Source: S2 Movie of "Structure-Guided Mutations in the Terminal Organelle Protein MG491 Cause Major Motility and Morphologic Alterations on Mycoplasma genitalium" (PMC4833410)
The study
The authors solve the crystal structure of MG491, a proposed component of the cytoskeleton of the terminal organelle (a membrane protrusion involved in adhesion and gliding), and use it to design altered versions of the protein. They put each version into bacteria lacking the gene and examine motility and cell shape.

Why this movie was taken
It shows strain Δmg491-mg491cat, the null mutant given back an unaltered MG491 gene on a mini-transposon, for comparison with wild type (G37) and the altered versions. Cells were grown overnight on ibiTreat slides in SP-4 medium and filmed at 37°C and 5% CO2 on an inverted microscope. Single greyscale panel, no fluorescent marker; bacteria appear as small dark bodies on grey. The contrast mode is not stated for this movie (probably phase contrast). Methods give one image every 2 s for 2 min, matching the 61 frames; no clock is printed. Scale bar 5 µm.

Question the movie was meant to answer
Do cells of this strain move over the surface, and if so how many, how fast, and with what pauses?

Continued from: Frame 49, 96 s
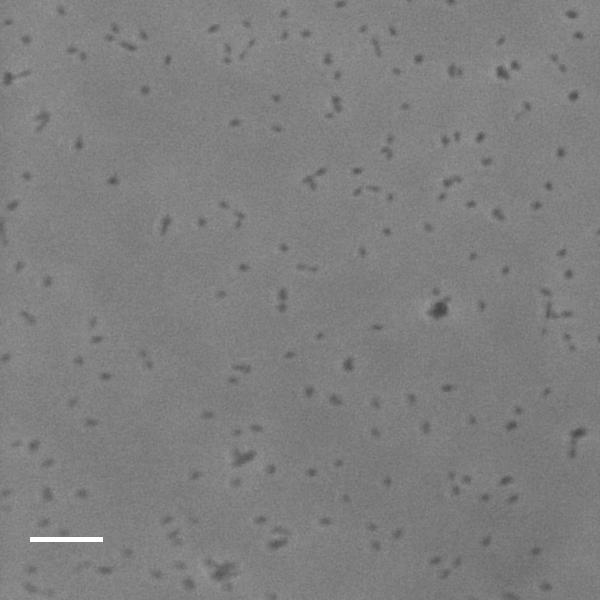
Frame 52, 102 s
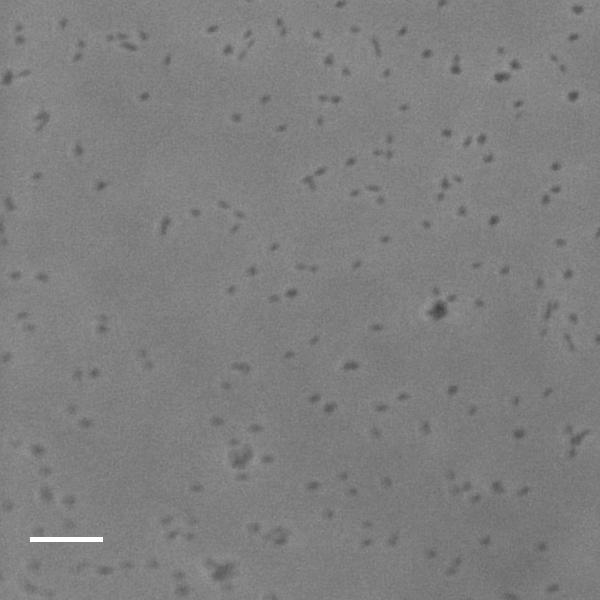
The complemented cells in the large clump are not all held for good. The small projection noted at 96 s works outward by roughly 0.4 µm and by 102 s looks like a separate cell at the clump's edge, the clump's first apparent release. This supports the idea of a member gliding out, so capture here may be reversible; whether it is the cell that joined at 72 s cannot be told.

Other cells swap partners. In a group of three, the middle cell leaves one neighbour, widening that gap from about 0.8 to 1.5 µm, and comes within 1 µm of the other. An L-shaped group loses its arm as one cell tucks against a still, elongated body and another moves off. A vertical body turns and opens into two cells about 1.3 µm apart.

A lone glider turns right through nearly a right angle at about 0.16 µm/s without stopping. Several spaced pairs remain fixed.

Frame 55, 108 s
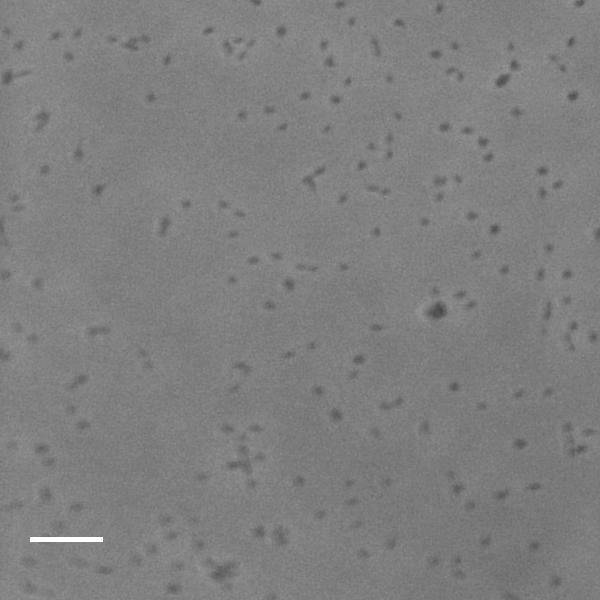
The complemented cells confirm that the large clump can release a glider: the cell at its edge at 102 s moves about 0.6 µm farther out and by 108 s lies clear of it, coming within about 1 µm of another single. The clump's core does not shift, so its members can differ in engagement or hold. A second, looser clump gradually opens from a rounded mass into a branched group, as expected if its cells pull in different directions and their mutual adhesion is weak.

Circling also makes contacts repeat. The cell that slid off the end of an arc at 96 s curves back and by 106–108 s touches the same still, elongated body again. Such a return could easily be read as attraction, but a closed path is enough to explain it.

Gliding itself remains undiminished. One cell leaves a still neighbour at about 0.2 µm/s, opening the gap from roughly 0.9 to 2.1 µm. An elongated body separates into two cells about 1.2 µm apart, while two others close from about 1.7 µm into one body. A joined pair swings through nearly a right angle but stays together, so turning does not always end in separation. Several pairs and a V-shaped group of three remain fixed.

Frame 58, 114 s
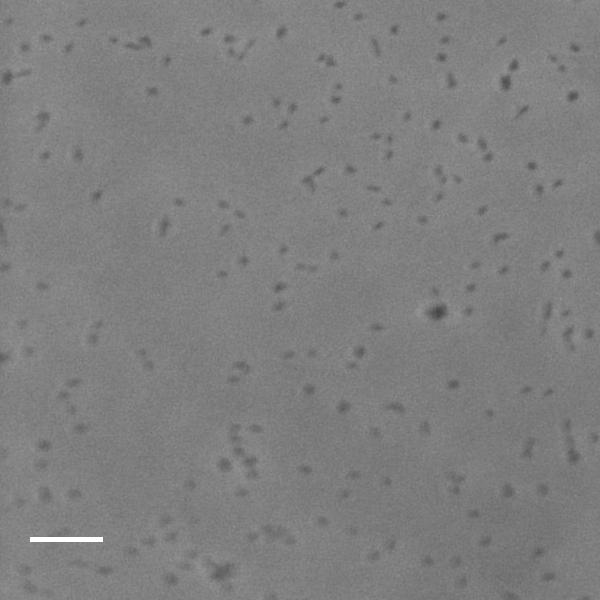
The complemented cells are still gliding at undiminished speed near the end of the recording, and their independent movement now breaks up the looser clump. From the branched group of 108 s, one arm draws away and the core opens, until by 114 s most members show as separate cells. The large clump keeps its compact core, so the two probably differ in how tightly their cells adhere. Two free cells beside it, possibly including the one it released, part from about 1.1 to 1.6 µm.

Elsewhere, one pair leaves in opposite directions, from about 1.6 to 2.8 µm, while a lone cell covers about 1.1 µm in near-equal steps to approach two others. A horizontal body turns nearly upright and opens into two cells about 1.2 µm apart; another pair closes and tilts upright as one body, again fitting unequal pulls. The V-shaped group and several pairs remain fixed, so long-term stillness coexists with active gliding, its cause unresolved.

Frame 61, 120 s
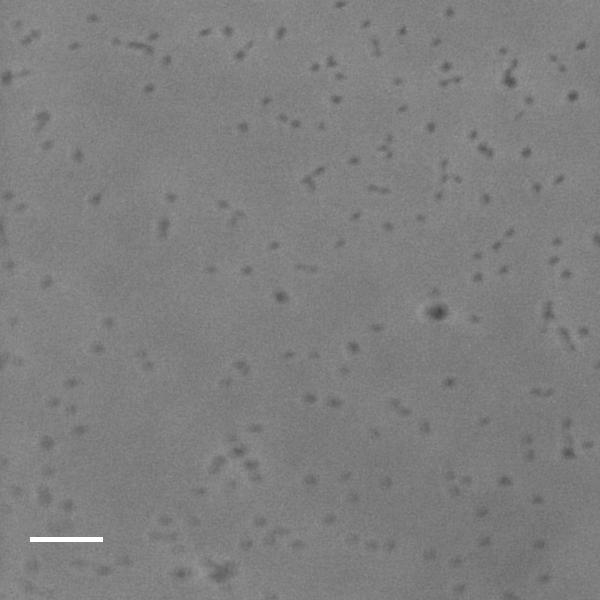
The complemented cells are still gliding in the last image, with no sign of slowing over two minutes: about three-fifths of tracked bodies are moving at any time, typically at 0.11 µm/s. Nearly all gliders followed throughout (53 of 56) have gone round at least one full circle, so a typical one has travelled about 11 µm yet lies little more than 1 µm from where it began. Contacts keep turning over. An elongated body opens within 2 s, its two cells steadily parting to about 1.3 µm, while another pair closes from 1.3 µm, touches by 118 s and forms one compact body. A circling cell reaches the same still, elongated body for the third time since 90 s.

The large clump keeps its core, and the V-shaped group and several spaced pairs remain still beside active gliders. Some single cells have stopped and restarted, but for these groups anchoring, lost motility and a halt linked to division remain possible causes.

Unaltered MG491 therefore accompanies a working gliding machine in many cells. This supports functional complementation, but how fully it restores wild-type behaviour requires comparison with G37 and the null mutant, neither of which appears here.

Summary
*Mycoplasma genitalium* glides with its terminal organelle, whose surface adhesins grip the substrate around an internal core; MG491 is thought to help link organelle and cell body. None of these parts is resolved here. With unaltered MG491 restored, many cells were gliding by 6 s and still did so at 120 s, without slowing. Their main habit is circling: 53 of 56 gliders followed throughout closed at least one loop, usually 0.4–1 µm in radius and about 30 s per lap. Some turned left and others right, and 57 of 62 with clear turns kept the same hand, so engine and steering appear to belong to each cell. Encounters were mostly brief because curved paths carry cells together and apart, sometimes repeatedly with the same partner (90–120 s). The large clump took in a cell by 72 s and released one by 108 s, while a looser clump dispersed by 114 s. A minority, including the V-shaped group and several spaced pairs, stayed in place.

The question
Yes, cells of this strain move. About 60% of tracked bodies were moving in any 10 s window, and about a fifth of the starting sites stayed occupied to the end. Movers typically made 0.11 µm/s; 0.2 µm/s belongs to the fastest few. Pauses occur: single cells still from the start set off at about 30, 40 and 43 s, one glider halted from about 52 to 70 s and ran again, and another stopped at about 78 s and never restarted. Their average frequency is uncertain, because crowding breaks tracks. The same measurement on the wild-type movie (G37) gives 61–66% moving, 0.11 µm/s and similar circles, whereas cells of the ΔNt version, sparse and clumped, mostly stay put (8–27% moving). Complementation therefore looks close to wild type in these fields; the null mutant is not among these movies. Another study counted 93.8% of wild-type cells as motile, at 0.152 µm/s (PMC2759538), probably with different criteria.

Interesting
1. Still bodies include many spaced pairs, some apparently linked (0–120 s). In *M. pneumoniae*, cells stop while duplicating the organelle (PMC2759538), and about 13% of wild-type *M. genitalium* had two or more organelles (PMC8475190); damaged or firmly anchored cells could look the same. The stillness is clear, the cause a guess. Longer filming with labelled organelles and DNA, plus a viability stain, would test it.

2. Each cell keeps its own circle size and usually its hand. Organelle curvature is a likely cause, since losing MG217 changes gliding direction in this species (PMC4923136), but it is not visible here. Imaging tagged organelles while tracking would show whether bend predicts radius. It would also separate touching cells that pull on each other from gliders that merely cross, which look alike here (36–42 s).

3. Clumps can gain and lose gliders, so their size may reflect a balance of capture and escape. Two seen events on the large clump are suggestive only, and the cell released may or may not be the one captured. Tracking individually labelled cells at several densities, including non-gliding strains that still adhere, would separate motility from adhesion.

